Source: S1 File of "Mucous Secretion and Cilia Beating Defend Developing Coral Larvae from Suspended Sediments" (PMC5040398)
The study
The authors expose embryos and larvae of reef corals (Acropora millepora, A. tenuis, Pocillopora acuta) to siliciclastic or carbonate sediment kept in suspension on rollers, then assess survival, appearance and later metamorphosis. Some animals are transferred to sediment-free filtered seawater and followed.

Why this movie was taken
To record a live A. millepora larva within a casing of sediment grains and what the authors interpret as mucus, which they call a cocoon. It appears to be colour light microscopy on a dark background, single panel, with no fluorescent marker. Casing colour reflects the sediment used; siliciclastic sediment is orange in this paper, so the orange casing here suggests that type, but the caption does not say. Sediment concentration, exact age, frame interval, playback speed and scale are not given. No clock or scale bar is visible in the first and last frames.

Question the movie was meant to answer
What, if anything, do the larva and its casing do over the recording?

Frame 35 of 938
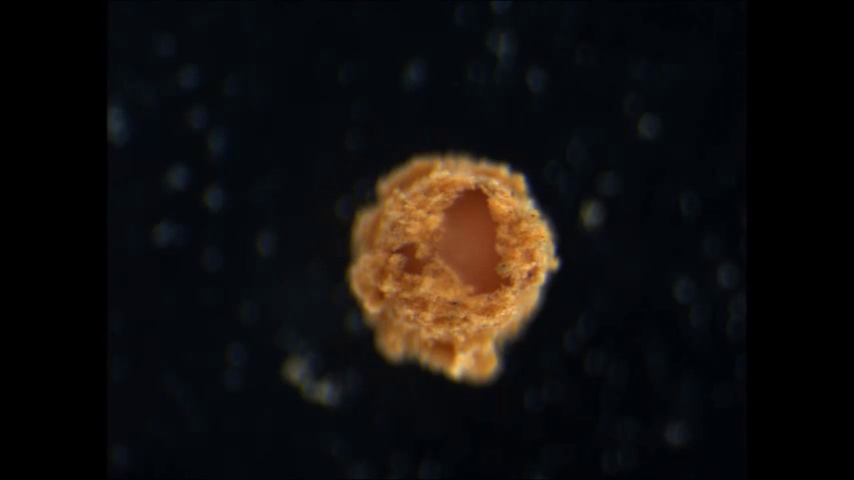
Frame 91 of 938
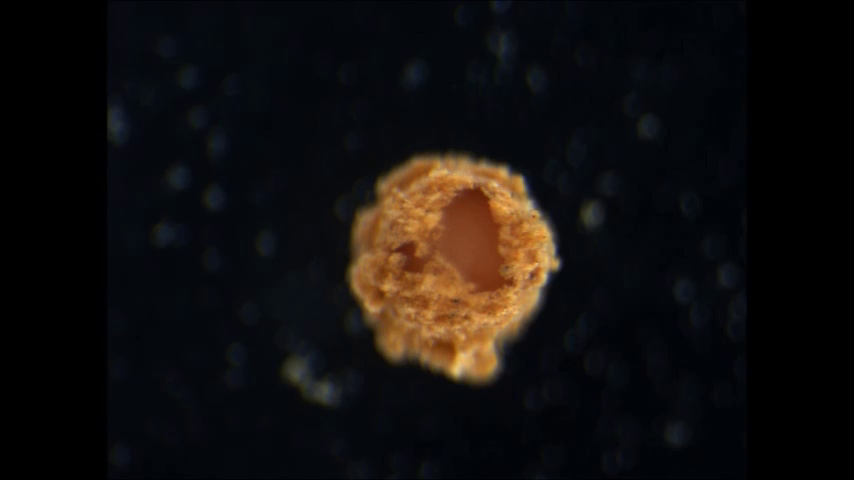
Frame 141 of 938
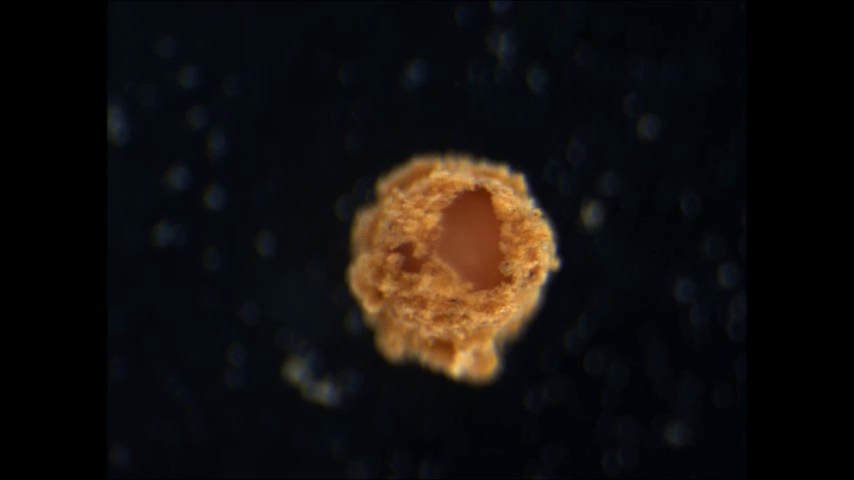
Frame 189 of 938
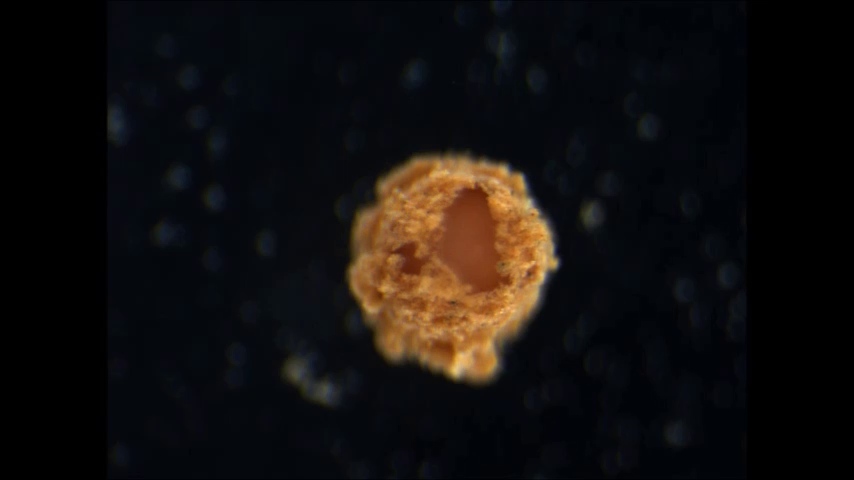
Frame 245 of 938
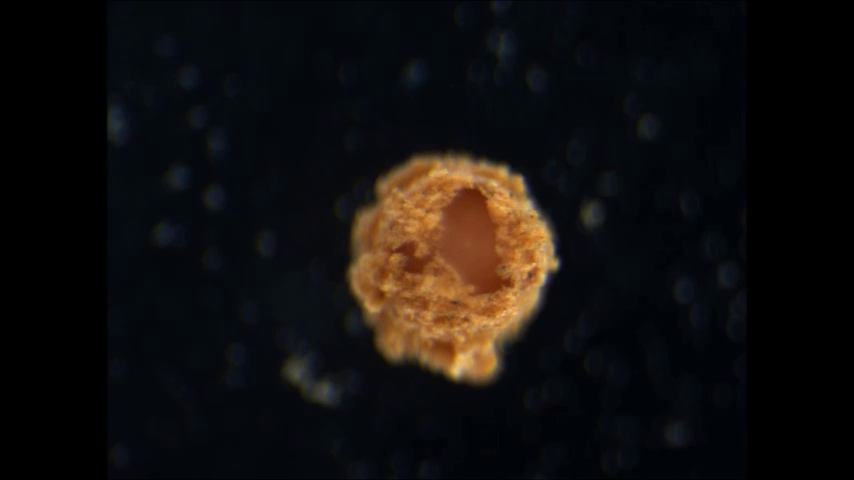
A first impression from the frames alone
Casing wall bulges twice for each full turn of the larva, like a two-lobed cam. Seen: the skin pattern returns after about one turn (11 to 351, 161 to 557, 411 to 865), while the opening is widest near 127, 319, 513 and 735-775 and narrowest near 37, 215, 415, 621 and 880. That is two wall cycles per skin cycle, and the ratio holds although the speed changes. The bulge climbs the side wall in the same sense as the skin moves, and facing walls part together. Inference: a body with an oval outline turns inside a pliable shell and deforms it. The background mentions only a larva in a casing, not a mechanical coupling between rotation and casing shape. Slow contraction waves would have to stay phase-locked to the skin to imitate this.

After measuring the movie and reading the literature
Spinning coral larva kneads its casing like a cam
In one filmed coral larva spinning inside its shell of mucus and sediment, the shell wall was pushed out about twice for each return of the larva's skin pattern, in a two-lobed bulge travelling round with the spin, as a slightly oval body turning in a soft bag would do.

This rests on one Acropora millepora larva, filmed for about 2.3 turns and 4.6 cycles of its casing wall. The most direct test, body angle against wall phase, did not give the expected result: a tracked mark turned 0.70-0.72 of a turn per wall cycle over its visible arc rather than 0.5, with 0.31 and 0.18 in short fragments, and fitting the skin to a turning sphere gave only about 200 degrees per recurrence. These err in opposite directions, and drifting pole and static lighting could explain them, but that was not shown. Optical sections and a stopped spin cannot be had from this movie.

What is seen is firm. The larva sits in mucus and orange grains with a window onto its skin. The background is still to about half a pixel, while the wall swings by up to 6 px. Facing walls part together, so the casing changes shape.

The exposed skin pattern returns after 340 to 462 frames as the spin speeds up and slows. In wall cycles the return is nearly constant, 1.96 +/- 0.04, although the samples overlap and amount to little more than one independent comparison. Skin correlation is 0.56 after two wall cycles and 0.09 after one, with some single starts reaching 0.46 at one. A pale mark follows a similar counter-clockwise arc in both of its long passages.

The strongest evidence is spatial. Over 343 patches, outward motion runs twice round the circle in the sense the skin turns: 1.13 px for the two-lobed travelling mode, against 0.48 for three lobes, 0.44 for wobble and 0.25 for breathing. It dominates in three of three windows, and imposed wobble, breathing and squeezing are told apart by the same code. A two-lobed shape fixed to a turning body predicts this winding and the two-to-one timing. The finer harmonics do not all fit a simple oval.

The best reading is a slightly oval body working its casing like a cam. The outline is hidden, so the cause is inferred. Non-round embryos and elongated older larvae fit; the near-round emerging larva in Fig 3h counts against. A muscular wave locked to the spin remains possible, though known contraction in this species is slow and comes with ciliary arrest.

The paper reports spinning and tearing, but nothing found in its searched passages, Figs 3, 4, 6 or S1 Fig describes the coupling; Fig 2 was not opened. Searches found no equivalent. Whether the kneading aids escape is untested; the window showed no clear net growth.

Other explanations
1. Rotating muscular contraction wave locked to the skin. For: A. millepora larvae contract the whole body (PMC13245902), and body outline here is unseen. Against: the known contraction is a slow shortening after dimming with ciliary arrest, not a wave circling at the rotation rate. About 10%.
2. Eccentric round body or whole-casing wobble. Predicts m=1. Measured m=1 is 0.44 against 1.13 for m=2; control wobble is cleanly m=1. About 4% as main cause; it may supply the smaller m=1 part.
3. A true rotation different from one turn per recurrence (as checks read literally: 0.55 to 1.4 turns), for example with repeated marks. The two biased estimates disagree in opposite directions, and the two-lobed winding fits one turn. About 5%.
4. Skin recurrence is only wall shadow. Predicts recurrence at one wall cycle: mean 0.09 there against 0.56 at two, though single starts reach 0.46 at one cycle, so some shadow is present. About 3%.
5. Breathing or rhythmic round contraction. Predicts m=0: 0.25 against 1.13. About 1%.
6. Drift, focus or codec artefact. Excluded by the static background.

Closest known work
Nearest opened: PMC5040398 (source, passages read). Same larva reported spinning and tearing the cocoon; left as new is the two-lobed travelling deformation of the wall and its roughly 2:1 relation to the skin pattern.
PMC13245902 (opened, passages read): A. millepora larvae spin on their own axis and change from elongated to rounded by contraction; no casing. Used for the contraction rival.
PMC5345069 (opened, passages read): cites the mucus response; no casing mechanics in the passages found.
Not opened, search hits only: PMC4007640 (Helisoma embryos), PMC12714399 (rotational migration and matrix deformation in epithelial culture). That ciliated embryos rotate inside capsules is established knowledge, not checked here. Eight title-and-abstract searches (35-37 include nine queries in all) found no spinning embryo or larva reported to deform its casing twice per turn; older embryology outside this index was not covered.

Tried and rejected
Phase-correlation tracking failed on the library version, replaced by gradient tracking. Sphere registration of skin gave about half the expected angle. Spot detection without the fixed mask locked onto rim pixels, redone with the mask. Strict slope test of mark angle against wall phase did not return 0.5 (0.70, 0.72, 0.31, 0.18). Opening area did not track the cycle cleanly and net growth was not detected.

